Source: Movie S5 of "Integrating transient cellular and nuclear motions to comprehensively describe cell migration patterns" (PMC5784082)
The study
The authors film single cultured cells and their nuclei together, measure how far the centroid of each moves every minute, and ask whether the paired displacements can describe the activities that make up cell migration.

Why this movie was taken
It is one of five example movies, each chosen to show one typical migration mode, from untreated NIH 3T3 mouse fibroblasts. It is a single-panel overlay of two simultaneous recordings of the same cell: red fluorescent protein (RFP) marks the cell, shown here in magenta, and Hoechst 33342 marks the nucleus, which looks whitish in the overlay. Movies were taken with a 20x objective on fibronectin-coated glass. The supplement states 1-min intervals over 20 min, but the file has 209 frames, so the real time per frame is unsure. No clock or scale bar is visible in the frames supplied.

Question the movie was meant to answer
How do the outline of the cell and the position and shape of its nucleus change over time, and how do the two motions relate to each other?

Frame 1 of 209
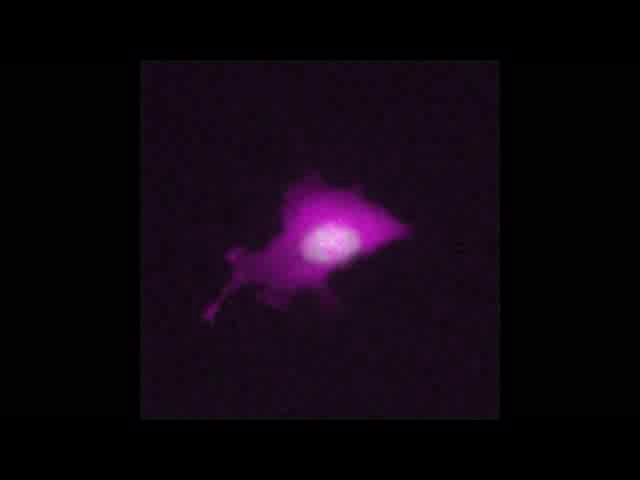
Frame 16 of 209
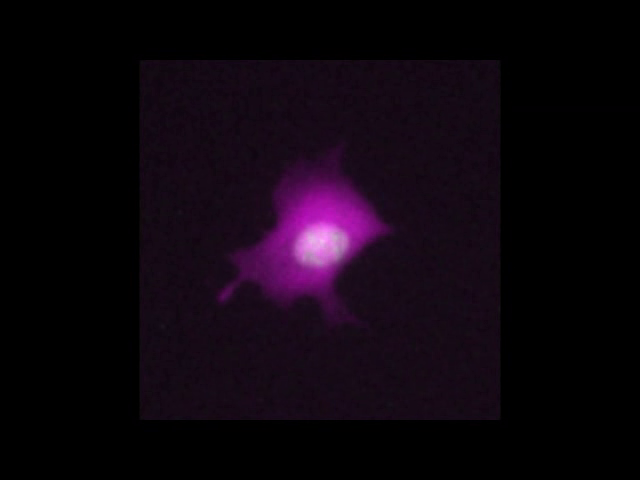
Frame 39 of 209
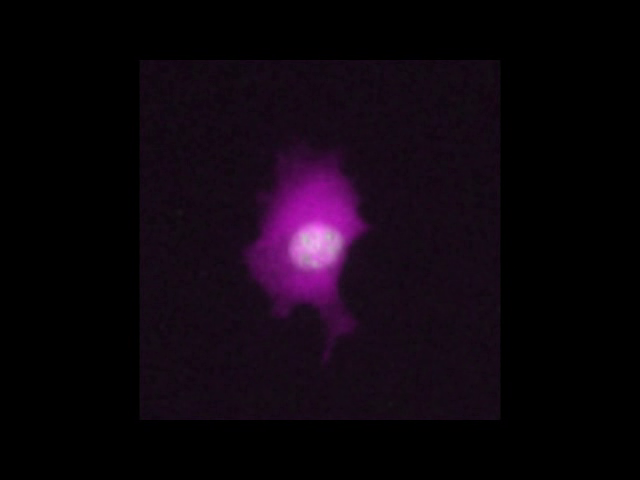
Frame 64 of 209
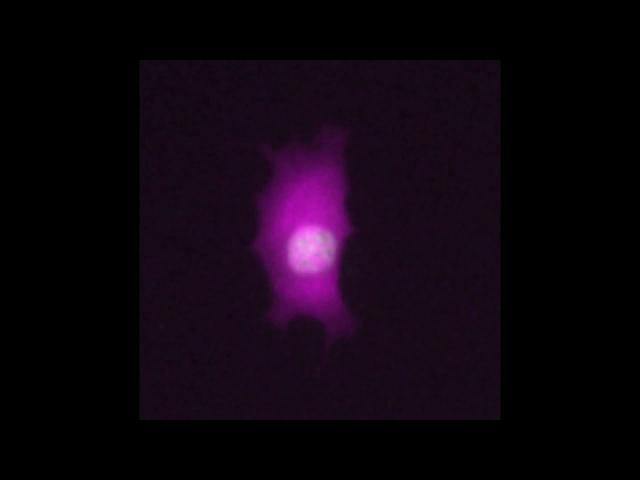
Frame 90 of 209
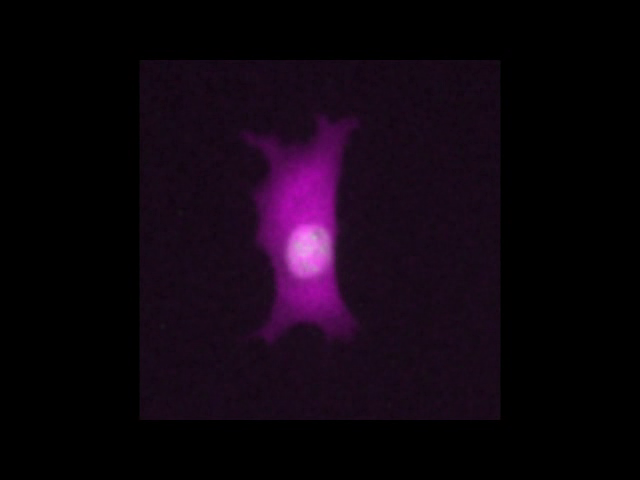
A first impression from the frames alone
The nucleus rotates as well as reshapes, and keeps turning long after the cell outline has turned. Seen: the cell outline has adopted its new axis by about frame 39. The patchy landmarks inside the nucleus keep moving round in the same sense until about frames 126-143, for example a patch that travels from the shoulder nearest the smooth flank to the front pole. The outline of the nucleus swings further than the landmarks do, passing through a nearly round shape. Rotation and deformation therefore both contribute. Turning fades at about the time forward transport starts. Known: cytoskeletal links through LINC complexes and dynein on microtubules can turn nuclei. Inference: the nucleus may relax slowly toward a new cytoskeletal axis, and rotation and translation may be separate phases. Centroid-only paired displacements would miss the rotation entirely.

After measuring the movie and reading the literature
Nucleus truly rotates, lagging the cell's turn
In the one turning fibroblast filmed, the cell's long axis switched first and the nucleus then rotated by about 55 degrees, slowly, stopping about when it began to move forward; the authors already name nuclear rotation as a stage of this turn.

This is one cell and one turn. There is no depth information and no cytoskeletal channel, so tilt is judged only indirectly and the cause is untested.

A fibroblast that changes direction must realign its nucleus as well as its edges. The question was whether the nucleus here really turns, or only changes from a horizontal to a vertical ellipse by way of a round shape.

The green channel shows nearly pure Hoechst, so the pixels can answer. The outline swings about 70 degrees, but a synthetic stretch with no rotation produces the same outline. Texture matching after removing shape separates the two: it reads -0.9 degrees for no rotation and 57.7 for a true 55. On the real nucleus it reads 53-57 degrees across six settings, complete at about frame 126 to 136. Inner, outer and opposite parts agree in the chained measurement, although direct matches spread from 47 to 60. The nucleus also rounds to an aspect ratio near 1.12 and then lengthens. The observation therefore holds.

The landmarks reach half their turn 60-71 frames after the cell axis does, at every threshold tried. However, the early axis change is a switch of which extensions are longest, and the cell keeps elongating until frame 109-150. Against elongation the lag shrinks to about 12-32 frames at half-time and loses a consistent sign at completion. A nucleus following continued narrowing explains the data as well as slow relaxation toward an axis fixed at frame 39. Rotation fades as forward nuclear motion starts near frame 136, so the two are separate here.

Three of four other movies give 9 degrees or less. Movie S1 gives 20 during nuclear rounding, with sectors that disagree, so it is neither a clean control nor a second case. None contains another large turn.

The paper already describes most of this. Supplementary Fig S1 divides this movie into contraction, sampling with nucleus relaxation, 'nucleus rotation and new polarity development', and forward movement. No angles appear in it or in main Figs 1-5. The measurement adds that nearly half of the landmark rotation happens during the relaxation phase, so the phases overlap.

Nuclear rotation into the future migration axis is established for fibroblasts, and slow settling of nuclear orientation has been reported on changing substrates. The result is real and cleanly measured, but it mostly puts numbers on what the authors already wrote.

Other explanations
1. Pure reshaping without turning: excluded for this cell; a zero-rotation stretch reads -0.9 deg against about 55 observed.
2. Tilt or internal chromatin rearrangement: about 5%. All sectors agree in the chained measure and area stays nearly constant, but there is no z data to exclude it.
3. Whole-cell or stage rotation: excluded; cell axis is flat from f41 to f140 while landmarks turn about 45 deg.
4. Unrelated spontaneous spin: about 15-20%. One-way and stops near alignment, but one cell cannot settle it.
5. Nucleus follows continuing cell narrowing, not a delayed response to the early axis switch: a live alternative, about as likely as slow relaxation (cell elongation half-time f57-74, 90% f109-150). The early axis switch happens at low cell AR (minimum 1.34-1.38 near f16-24) and is partly retraction of the old tail and growth of new extensions.

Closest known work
Nearest: PMC5784082 (source, opened): names the nuclear rotation phase in this same cell, without measuring it.

PMC5974301 (opened at passages): states that fibroblast nuclei show restricted x/y rotation during front-rear polarisation, bringing the nuclear long axis in line with the future migration axis, citing Maninova 2013. It also cites Levy & Holzbaur 2008 on dynein-driven rotation in motile fibroblasts. I did not open those cited papers. Same kind of event; no landmark-versus-outline comparison in the passages read.

PMC6373915 (opened at passages): mouse fibroblasts on forming wrinkles; spread of nuclear orientation narrows over about 2 h while the Golgi-nucleus axis is aligned from the start. Population outline angles.

PMC9355574 (opened at passages): nuclei elongate and rotate to a new pattern, coaligned at 4 h. Hours, outline axis.

PMC7195445 (opened at passages): no relevant measurement found.

Left as new: only the angles and timing for one cell, the outline running ahead of the landmarks, and the overlap of relaxation with rotation.

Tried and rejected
Outline angle as proof of turning: rejected, since a zero-rotation stretch gives the same outline. Tested and rejected: stage or cell rotation, parameter dependence and sector incoherence. A long lag behind cell elongation: not robust. Coherent rotation in S1: not established. Separate relaxation and rotation phases: not supported. A consistent lag across cells, tilt, and mechanism: not testable. Time per frame could not be read from the pixels; Fig S1 (t=1-61) conflicts with the '20-minute period' caption.

